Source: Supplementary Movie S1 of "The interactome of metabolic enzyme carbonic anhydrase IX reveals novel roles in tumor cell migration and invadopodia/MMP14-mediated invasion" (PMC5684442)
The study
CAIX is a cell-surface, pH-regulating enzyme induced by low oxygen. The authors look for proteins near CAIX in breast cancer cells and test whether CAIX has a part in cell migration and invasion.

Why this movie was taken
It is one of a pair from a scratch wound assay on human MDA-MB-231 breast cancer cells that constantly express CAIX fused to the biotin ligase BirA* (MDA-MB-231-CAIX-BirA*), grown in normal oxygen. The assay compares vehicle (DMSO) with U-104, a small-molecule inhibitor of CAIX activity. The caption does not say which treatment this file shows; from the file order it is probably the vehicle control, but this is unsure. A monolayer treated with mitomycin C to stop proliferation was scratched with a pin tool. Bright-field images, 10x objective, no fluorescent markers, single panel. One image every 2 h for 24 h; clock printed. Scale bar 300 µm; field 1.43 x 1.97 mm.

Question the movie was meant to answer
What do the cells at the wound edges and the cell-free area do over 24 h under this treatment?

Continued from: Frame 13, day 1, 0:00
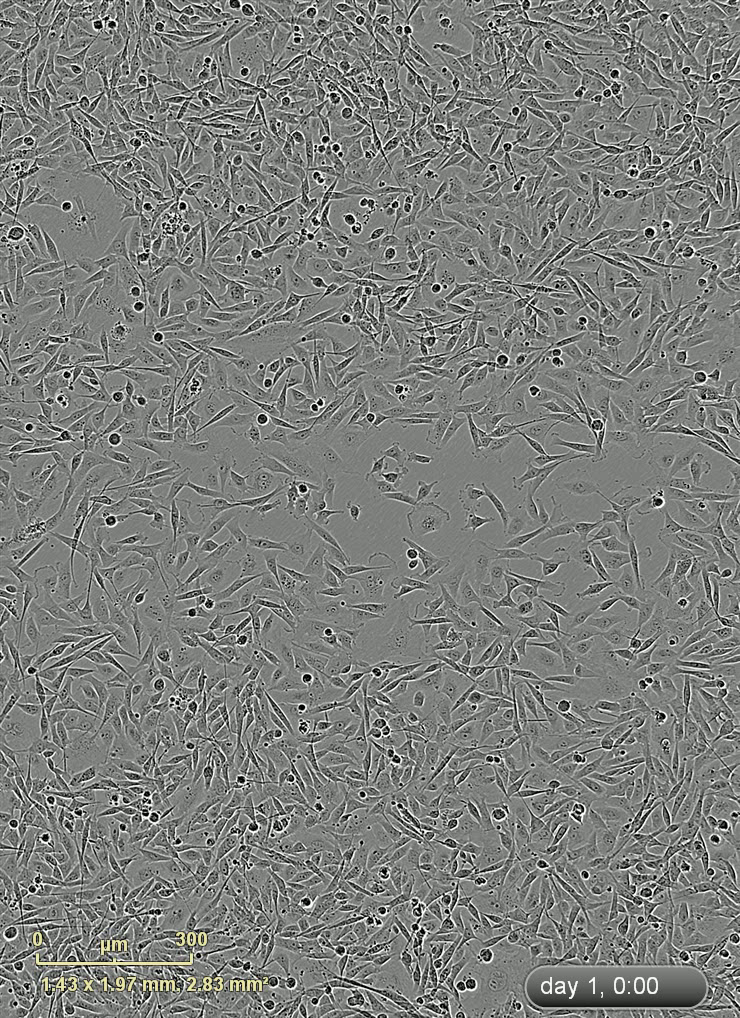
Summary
MDA-MB-231 cells close this wound mainly by individual mesenchymal migration. Each cell probably couples Rac-driven actin protrusion, integrin adhesion and myosin-driven rear retraction, without strong junctions binding neighbours into a sheet. At 0:00, fronts about 700 µm apart contained many rounded cells. By 2:00 about a third of these had respread, deep in the monolayer as well as at the edges, and respreading continued more slowly until about 18:00, so early advance mixed spreading with migration. By 6:00 cell bodies occupied former wound area and the gap was about 450–500 µm. By 12:00 it was about 300–370 µm, with the lower front leading and polarised scouts ahead of it. One stretched scout had apparently retracted its tail by 14:00, when one side of the wound began to fill faster. Around 18:00 loose strings from both sides met there. After the first two hours cells covered a further 6–8% of the original gap every two hours with little slowing, although packed margins stalled: infiltration replaced front advance. By 24:00 about 80% was covered, with bare ground mainly centrally. Mitomycin C makes division an unlikely main source of closure.

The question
Edge cells respread, polarised and migrated into the gap, increasingly as scattered individuals. Frames from 2:00 to 12:00 show the advance, those from 14:00 to 18:00 show scouting and first meetings, and 22:00 to 24:00 show local interleaving with an incompletely closed middle. The movie clearly answers what cells and gap do under this treatment. The paired movie gives the contrast: from a similar gap (about 730 µm), its fronts stay about 480 µm apart at 24 h and cells cover only about a quarter of the gap. This fits the present file being vehicle and the other U-104, and in other work CAIX improves migration through its catalytic domain (PMC3787331). It is not proof: neither file is labelled, each is one field, and the paired monolayer started visibly sparser, which alone could slow closure. Bright-field images report neither pH nor CAIX activity.

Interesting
First, early respreading is probably not what separates the two movies: rounded cells fell by about a third within 2 h here but by more than half in the slower-closing pair. In other cells CAIX aids initial spreading through its proteoglycan-like domain and migration through catalysis (PMC3787331), so a catalytic inhibitor might slow travel yet spare spreading. The counts are clear; the link to CAIX is speculation, and density differs. Density-matched wounds with U-104, a catalytically dead CAIX and one lacking the proteoglycan domain would test it.

Second, very large, flat cells stay nearly in place in both sheets. Pale areas in the upper sheet that look bare probably each hold one, about 150–190 µm across with a granular centre; neighbours skirt some and crowd over others. At least two such cells are already recognisable at 0:00, so they probably predate the wound and may be polyploid. Their presence is fairly sure, their ploidy is not. DNA and membrane staining, plus tracking with and without mitomycin C, would help.

Third, many cells late in the gap lie along the wound, and the probable crescent scout turned sideways. Contact inhibition of locomotion could redirect cells as fronts meet, though random steering is equally plausible. My confidence is low. Imaging every few minutes with a Rac biosensor, comparing colliding with isolated cells, would separate these.

